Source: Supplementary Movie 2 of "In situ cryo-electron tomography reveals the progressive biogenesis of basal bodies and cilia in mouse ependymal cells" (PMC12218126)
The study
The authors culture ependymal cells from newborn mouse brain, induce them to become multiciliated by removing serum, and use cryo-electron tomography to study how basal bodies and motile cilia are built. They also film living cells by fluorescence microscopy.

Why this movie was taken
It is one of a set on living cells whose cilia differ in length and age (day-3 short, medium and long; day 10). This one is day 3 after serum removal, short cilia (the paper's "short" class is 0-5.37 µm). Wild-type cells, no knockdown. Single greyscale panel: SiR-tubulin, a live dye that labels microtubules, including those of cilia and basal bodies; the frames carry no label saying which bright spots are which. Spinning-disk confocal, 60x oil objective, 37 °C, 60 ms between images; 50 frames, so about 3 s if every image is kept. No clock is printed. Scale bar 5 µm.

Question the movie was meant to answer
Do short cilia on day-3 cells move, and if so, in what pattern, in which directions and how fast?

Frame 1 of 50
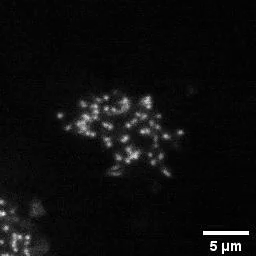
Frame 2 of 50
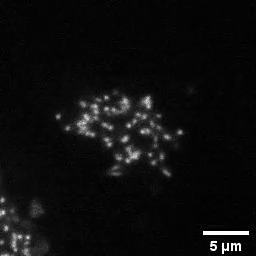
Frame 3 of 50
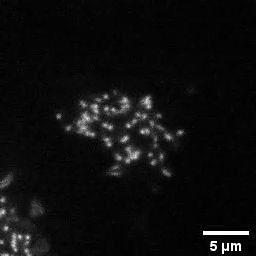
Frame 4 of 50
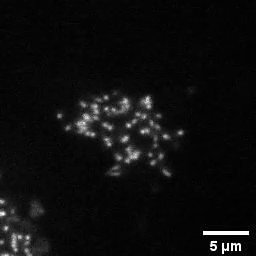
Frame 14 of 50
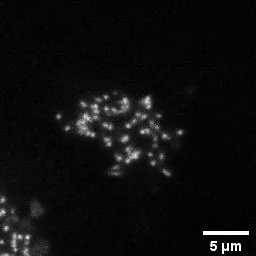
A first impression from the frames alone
Axoneme and adjacent puncta may lock intermittently, then slip, instead of running as independent oscillators. The summary reported a slip of about one cycle between the axoneme (~5 Hz apparent) and the two puncta (~4.6 Hz apparent). In the kymograph and close-ups the slip looks uneven. From about frame 12 to frame 37 the axoneme's visits (12-13, 16-17, 20, 23, 26-27, 30, 33-34, 37) coincide within about one image with the puncta's displaced position (12-13, 15-16, 19-20, 23-24, 26-27, 30, 33-34, 37). Near the start (axoneme at 3 and 6, puncta displaced at 4-5 and 8-9) and the end (axoneme at 43 and 50, puncta displaced at 44-45 and 47-48, back at 50) they are out of step. By eye, the axoneme returns every ~3.5 images in the middle and ~3.2 images in the first and last stretches, as if it slows to match the puncta. Weakly coupled oscillators show such plateaus and slips. Coupling through fluid or cortex would be the guess. Reading error is about half an image, so an even slip is not excluded.

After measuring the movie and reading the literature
Uneven rhythm slip between one cilium and spots
In a three-second film of young brain-lining cells, one beating cilium and two nearby bright spots drift out of step unevenly (one case), and ordinary beat-to-beat irregularity is enough to explain it, so no link between them is shown.

The test the claim needs, whether the slip depends on relative phase across many slips, cannot be run: there is one cilium, one set of puncta and one slip in about three seconds. The coupling tests that could be run came out null.

Cilia are noisy clocks. If two tick at different rates, their relative timing slips; a weak link would make the slip pause and jump. The first reader saw such a pause between a beating cilium and two bright spots on a cell at the field edge.

Seen: the pause is there, in this one case. As sampled, the cilium beats at about 4.9 Hz and the spots at 4.6 Hz. The cilium gains nearly one cycle, quickly in frames 1-12, hardly in 12-37, moderately after (0.065, 0.005 and 0.022 cycle per frame). A second method agrees at three of three settings. An even slip with measured image noise matched this in 0 of 120 simulations. Some of the reader's listed visits were incomplete.

Not shown: a link. With the jitter fitted to each oscillator, independent clocks give a pause this flat in 41% of simulations; with a random walk set to the measured step size, in 31-42%. Slip speed does not depend detectably on relative phase (p 0.23-0.32). The rates move oppositely, but their correlation of -0.21 is at chance level (p=0.31), and a distant spot gives the cilium the same value. The cilium slows during the pause, but the spots, which start slow, never return to that rate. Two things count the other way: if true jitter were half as large, parts of the pattern would be unusual, and the coupling test had low power (8-83%). In other movies, about a tenth of distant pair windows pause comparably; near pairs are too few.

A side result: the two spots, 1.3 µm apart, stay within 0.03 cycle and share irregularities (correlation 0.88), unlike independent jitter (0 of 20,000). One pair in the central cell does likewise (0.95). Both pairs were picked for equal rates. The sharing shows that jitter is not independent reading error. It does not separate locked cilia from a rocking surface or one structure seen twice.

At 60 ms these rates could also be folded from about 12 Hz.

The paper reports only pattern, direction and frequency, tracked on the other cell. Plateaus with slips are established in Volvox flagella. The most sober reading is an uneven slip from jitter; imaging at 200 frames per second for tens of seconds would decide.

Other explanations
1) Weak intermittent coupling through fluid or cortex, about 0.18. For: plateau; axoneme slows in the middle; centres ~2.8 µm apart. Against: slip speed does not depend detectably on phase difference (statistic 5.05, p=0.23-0.32); the anticorrelation of detrended phases (-0.21) is expected by chance (p=0.31) and is the same with a distant punctum of different rate (-0.21); puncta do not return to their slow rate at the end. Power is low, 8-83% depending on noise and coupling, so absence is not shown.
2) Constant slip plus reading error, under 0.01: 0 of 120.
3) Irregular frame timing, about 0.02: would move all phases together; frame-to-frame steps of axoneme and puncta correlate -0.14 and -0.05.
4) Sampling artefact, about 0.05: 4.9 Hz cannot be told from 11.7, nor 4.6 from 12.0, at 60 ms. If both are folded, uneven slip remains with reversed sign; if only one is, their phase difference means nothing (inference; needs faster imaging).

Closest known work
Nearest: PMC4113993 (passages opened): two separated Volvox flagella at intermediate spacing show short synchrony interrupted by brief phase slips, linear drift when far, locking when near. Same: plateau-and-slip pattern. Differs: spacing varied and high-speed imaging; here one slip in 3 s. Left as new: only that an uneven slip is seen in one short-cilia mouse ependymal cell, without proof of coupling.
PMC3973360 (passages opened): noisy coupled-oscillator account of Chlamydomonas slips over thousands of beats; far more data.
PMC9940908 (passages opened): zebrafish carpets; cilia on one cell beat at similar frequency, synchrony is local. Resembles the shared rates of close puncta here; does not follow single short cilia.
PMC7790191 (passages opened): mouse ependymal cilia alignment to flow; no pairwise phase in the passages read.

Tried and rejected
Constant-slip null: rejected. Irregular timing: rejected. Phase-dependent coupling fit: null, low power. Anticorrelation as a coupling signature: chance level. My earlier statement that shared irregularity proves biological motion was too strong: it shows the jitter is not independent reading error. Pair (250,26)-(236,14), apparently locked (corr 0.67), not counted: blocky variability suggests compression spill-over (inference) and the centroid moves only 0.1-0.2 px. Punctum window (219,8) lies beside the lower punctum and is not counted.

